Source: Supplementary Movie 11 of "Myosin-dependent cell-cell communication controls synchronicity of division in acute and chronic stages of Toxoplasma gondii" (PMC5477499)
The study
The authors study the myosin motors of this intracellular parasite and ask whether parasites sharing one parasitophorous vacuole (the compartment they multiply in inside a host cell) can exchange soluble material. They test this by FRAP: fluorescence in a chosen area is bleached with a laser and the vacuole is then filmed.

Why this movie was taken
To run this test in immune cells met during infection. Host cells are activated mouse bone marrow-derived macrophages, not themselves labelled. Left panel: type I strain RH, 24 h after infection. Right panel: type II, cyst-forming strain ME49, 48 h after infection. Green is a soluble fluorescent protein stably expressed by the parasites (labels say YFP, caption says GFP). The red box marked 1 in the first frame is the area chosen for bleaching. The method is three images, two full-power 488 nm bleaches, then one image every 5 or 10 s. The first frame has no clock; the last reads 01:35, apparently min:s. No scale is given in the movie.

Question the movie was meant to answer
After bleaching, how does fluorescence change over time in the bleached area and in the rest of the vacuole, in each strain?

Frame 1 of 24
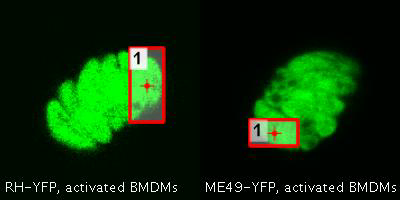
Each bright mass is a family of Toxoplasma parasites packed inside one parasitophorous vacuole. The macrophage around it is unlabelled and stays dark. The parasites multiply by endodyogeny, in which two daughters form inside each mother, so vacuole-mates are normally clonal descendants of one invader. In other work, their basal ends often stay joined through a residual body, and actin and myosins help maintain these links. The soluble fluorescent protein fills the parasite cytosol, so it can reveal whether sisters share cytoplasm. If they are sealed from one another, parasites bleached whole should stay dark and their neighbours bright. If they are connected, bleached parasites should refill while unbleached ones dim. A parasite only partly inside the box could also refill from its own cytosol.

Before bleaching, parasites throughout both vacuoles carry the protein, including those in the target areas at one end of each. The RH parasites bulge as rounded lobes around the vacuole's edge, and their signal looks near saturation, which could hide a modest early loss. The ME49 parasites are dimmer, with dark gaps between and perhaps within them. Neither vacuole looks obviously disrupted, despite macrophage activation, which can lead to attack on the vacuole membrane. No connection is resolved here, so exchange remains untested.

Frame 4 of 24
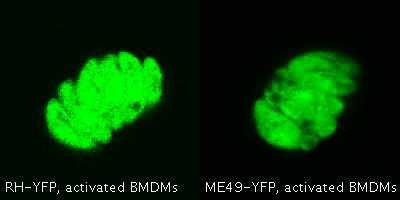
The parasites have not visibly lost fluorescence in either vacuole, so this still looks like the pre-bleach steady state. The target areas, now clear of the overlay, are as bright as their surroundings, and the vacuoles keep their shape. Production and loss of the soluble protein are too slow to matter over a few images, and any exchange between sisters would be invisible while they all carry fluorescent protein.

The uncovered parasites do show what the bleach will test. In RH, the endmost lobe is set off by a cleft and, in this plane, lies within the target, whereas its neighbour straddles the edge. Return of signal in the end lobe would therefore be the stronger evidence for supply from sisters. In ME49, a dark seam separates the targeted group from most of the vacuole, but parasites there extend beyond the target and could partly refill from their own cytosol. The seam is probably space between adjacent parasites; it does not rule out a basal connection outside this plane.

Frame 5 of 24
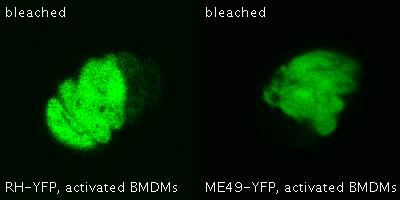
The laser has destroyed the fluorescence of the protein in the targeted parasites, creating a steep difference between them and their sisters. In RH, the end lobe and its neighbour persist as faint outlines at about a tenth and a fifth of their earlier signal, so they have been bleached, not lost from the vacuole. In ME49, the group beyond the seam falls to about a twentieth and is almost black.

The dark zones end along curved parasite borders, and parasites that seemed to extend past the target have darkened throughout. Soluble protein probably mixed through each cell during the two bleaches, carrying unbleached molecules into the beam. This weakens my earlier concern that those parasites could refill from their own cytosol: little bright reserve is visible in this plane, so later recovery would point more strongly to sisters.

The steep borders show that any exchange is slower than mixing within a cell, not that it is absent. The unbleached sisters dim too, by about a sixth on average in RH and by 10 to 27% in the ME49 parasites measured. Loss in both vacuoles, even in parasites far from the border, fits stray laser light, a brief dark state of the fluorophore or a focus shift better than early drainage.

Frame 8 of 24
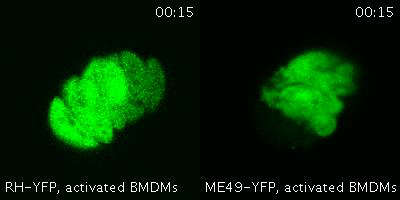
The bleached RH parasites are refilling, most simply with unbleached protein from their sisters. Their signal climbs at each time point to 15 s, when the end lobe is at about 45% and its neighbour at nearly 60% of the sisters' mean, too fast for new synthesis and maturation of the protein. Both gain by similar steps, and each fills fairly evenly instead of from the bright border. That suggests entry through a narrow opening, followed by rapid mixing inside the cell, probably through a basal connection outside this plane.

The unbleached sisters in both vacuoles regain part of their post-bleach loss by 5 s, so some of that dip was reversible. RH donors then decline slightly, most clearly beside the lower bleached border. The patch along the upper border stays bright, but it is saturated, as it was before the bleach, so its loss could be hidden.

ME49's bleached group gains only a faint haze, from about 5 to 10% of its earlier signal, so its exchange is much slower, absent or not yet detectable. Its unbleached sisters show no decline after their rebound. Spontaneous fluorophore recovery is an unlikely source of the RH gain: a wholly bleached vacuole in another movie of this study stays dark, as one did for 3 min in later work (PMC6372287).

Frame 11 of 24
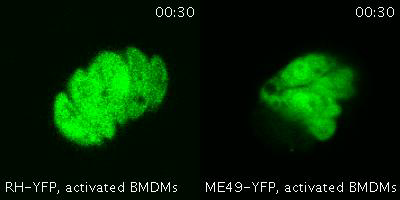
The RH parasites keep equalizing their shared pool of protein. Through 30 s the end lobe climbs to about 60% and its neighbour to about three quarters of their sisters' mean, while sisters across the vacuole slip a few per cent, lose their flat, saturated look and show internal texture. Total RH signal in this plane changes by only about 4% from 5 to 30 s, so the protein is mainly being redistributed, although saturation hides some donor loss.

The large upper RH parasite dims very slightly, except for a patch right against the bleached neighbour. This patch was already among the brightest, display-saturated areas before the bleach, so its persistence does not show poor connection; parasites probably overlap there in depth. A dark spot stands out again in the refilling region. It was present before the bleach, so it is probably an organelle that excludes the protein or a gap between parasites.

The ME49 bleached group stays nearly black. Its haze reaches about 12% of the earlier signal by 20 to 25 s and then stops rising. It fills the group out to its outer margin, well above the halo beyond the vacuole's opposite flank, so part of it is probably protein inside these parasites. The unbleached sisters show no matching loss, so rapid exchange across this boundary remains undetected.

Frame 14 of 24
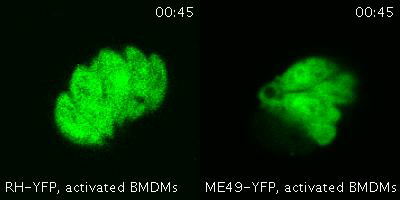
The RH parasites are approaching a common concentration of the soluble protein, but have not reached it. Over these 15 s the bleached lobes brighten further, to about 85% of the sisters' mean in the neighbour and almost three quarters in the end lobe, while clefts and texture become clearer among the donors. The shrinking contrast reduces the net diffusive flow, so recovery is slowing. The patch beside the bleached neighbour softens but still stands out, as expected for a place where parasites overlap in depth.

The ME49 parasites show no comparable transfer. Their bleached group remains nearly black, its faint haze no longer rises, and their unbleached sisters keep their signal. If imaging settings were similar, this stability argues against imaging bleach as the main cause of RH dimming, as does the nearly constant total signal of the RH vacuole.

At one end of the ME49 vacuole, a dark round space gains a more complete fluorescent rim. This is probably an unlabelled compartment, or a gap enclosed by parasite cytoplasm, moving into focus; it does not show protein crossing into the bleached group.

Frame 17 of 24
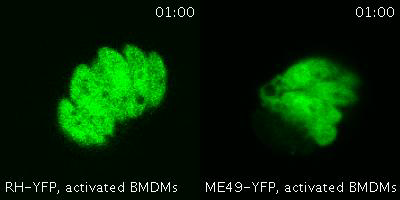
The RH parasites continue to even out their soluble protein, and net exchange is slowing. Over these 15 s the bleached neighbour rises to about 90% of the sisters' mean and the end lobe to a little over 80%, each gaining somewhat less than in the previous interval. Protein probably still moves both ways through the connections, but as concentrations converge the label reports less of that traffic. The bright patch beside the bleached neighbour persists with softer edges, still consistent with overlapping parasites.

The dark spot in the refilled region becomes rounder but does not fill. Similar small spots now show in unbleached sisters, so it is probably an unlabelled organelle or gap, not a leftover of the bleach.

The ME49 bleached group remains almost black after a minute beside bright sisters. This shows that little crosses this one boundary; the group could have lost its link, or even occupy a separate adjoining vacuole, and links among the unbleached sisters remain untested. The round space at the vacuole's end now appears as several smaller holes, probably through movement or a focus change.

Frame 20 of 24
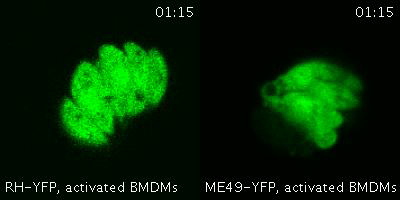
The RH parasites are now close to equilibrium: over these 15 s the refilled lobes gain only about 3 to 5%, and the end lobe stands at nearly 90% of the sisters' mean. Levelling off near the donors' signal suggests that most of the soluble protein is free to move and that few, if any, of the bleached cells in this plane are sealed off.

A second bright patch has become clearer among the unbleached RH parasites, where lobes meet far from the bleached border. Like the first, it is probably a place where parasites overlap in depth. The lobes' free tips separate more clearly, and a faint blurred lobe is left in a notch on the opposite side, so parasites or the whole vacuole are probably moving through the focal plane. The dark spots change outline without filling, as expected for organelles or gaps in a slightly shifting vacuole.

The ME49 bleached group still does not refill, while its sisters stay bright and their seams sharpen, probably through a focus shift. Any transfer across that boundary remains too slow to detect, though one vacuole cannot establish a strain difference.

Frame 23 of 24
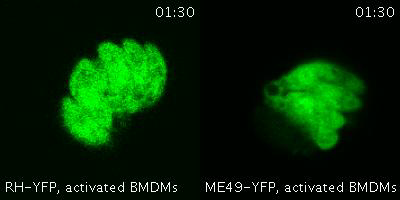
The RH parasites have essentially reached equilibrium. The end lobe holds at about 90% of the sisters' mean, level with many of them, and neither side shows a sustained gain or loss after about 80 s. Some four fifths of the end lobe's recovery came in the first 45 s after the bleach and it then levelled off, as expected when diffusion through narrow links runs down its own gradient. Without much remaining gradient, the label can no longer show whether those links stay open. The donors' stable signal also suggests that imaging bleach is minor at this stage. The notch on the side opposite the lobes' tips deepens, and the dark spots become less distinct, probably because the parasites shift slightly through the focal plane.

The ME49 bleached group remains nearly black after 90 s, and its bright sisters show no matching loss. Ninety seconds was ample for exchange in RH, so any link across this boundary is closed, absent or far more restrictive. A separate adjoining vacuole also remains possible.

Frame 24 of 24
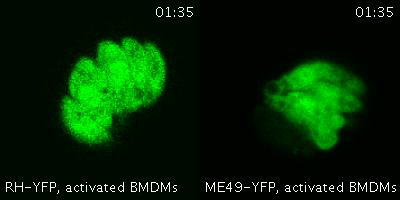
The vacuoles do not visibly change over these last 5 s, so both hold the state they had reached. In RH, the end lobe stays near its sisters' level, and the mottling and small dark spots that reappear are no larger than earlier flicker, probably from slight movement through focus. The bleached ME49 group stays nearly black beside sisters that keep their signal.

Together, loss from the RH donors, refilling of bleached parasites and a nearly constant total show that these sisters share soluble protein even in an activated macrophage. The basal route remains inferred, since no link is resolved. In other work, losing such links usually puts sisters out of step in division (PMC6372287), although one mutant with poor rapid transfer still divides largely in step (PMC6785269).

In ME49, the tested group is isolated on this timescale. This is not a fixed trait of the strain: another ME49 vacuole filmed in this study refills within about a minute, while one group in a large RH vacuole does not. Links may have been lost during growth or early conversion toward the slow-growing bradyzoite stage, but no stage marker is present, and a separate vacuole remains possible.

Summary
Toxoplasma sisters multiply inside one vacuole and, in other work, stay joined at their basal ends through a residual body, so soluble cytosolic proteins can pass between them (PMC6372287, PMC9613666). Bleaching created a steep difference within each vacuole (0 s). In RH, the end lobe and its neighbour rose to about 45 and 58% of their sisters' mean by 15 s and to 73 and 85% by 45 s, then levelled off near 90 to 95% around 65 to 80 s. Unbleached sisters fell by about a tenth from 5 s onward while total RH signal stayed within about 7%, as redistribution predicts. Each lobe filled fairly evenly, as expected if entry through narrow links limits the rate and mixing inside each cell is quick. The links were never resolved, so the basal route is inferred. Once concentrations matched, exchange could continue unseen.

In ME49, the bleached group stayed nearly black to 95 s, at about a tenth of its earlier signal, beside bright sisters that showed no matching loss. It was therefore isolated or extremely poorly connected on this timescale. Lost links, early stage conversion or a separate adjoining vacuole could each explain that, and this movie cannot choose among them.

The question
In RH, bleached parasites recover to near their sisters' level while the rest of the vacuole dims, then both level off (frames 5, 8, 14, 20 and 24). In ME49, the bleached area gains only faint haze and the rest stays bright after a partial rebound from a dip seen in both vacuoles just after the bleach (frames 5, 6, 14 and 24). The movie answers clearly whether visible recovery occurs in these two vacuoles, and only partly how far the rest changes: saturation hides some RH donor loss, and focus shifts could hide a small ME49 loss. One vacuole per strain, imaged at different infection times, does not establish a strain difference. Other movies of the study caution against one: another ME49 vacuole refills within about a minute, and one bleached group in a large RH vacuole does not.

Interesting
First, the ME49 bleached group doubles its faint signal, from about 5 to 12% of the earlier level within 20 to 25 s, then stops. The haze fills the group to its outer margin and far exceeds the halo beyond the opposite flank, so I think some of it is protein inside the parasites, with moderate confidence. It could come from an incompletely bleached mate in the same isolated group, limited transfer or partial fluorophore recovery, with some out-of-focus light. Z-stacks, a vacuole-membrane marker and a fully bleached ME49 vacuole would test this.

Second, bright patches persist where RH lobes meet, even after the lobes even out. Both places were already saturated before the bleach. They are probably parasites overlapping in depth, but could include a protein-filled residual body serving as a hub; confidence is low. Three-dimensional imaging with a residual-body or actin marker, then bleaching the patch alone, would separate these.

Third, RH lobes fan apart and the side opposite their tips grows more indented by 95 s, with a faint blurred lobe left in the notch. I am fairly sure the outline changes and that a parasite there leaves the focal plane, but not whether parasites rearrange, the macrophage deforms the vacuole, or it tilts. Volumetric imaging with host-membrane and parasite-surface markers, with unbleached controls, would tell.

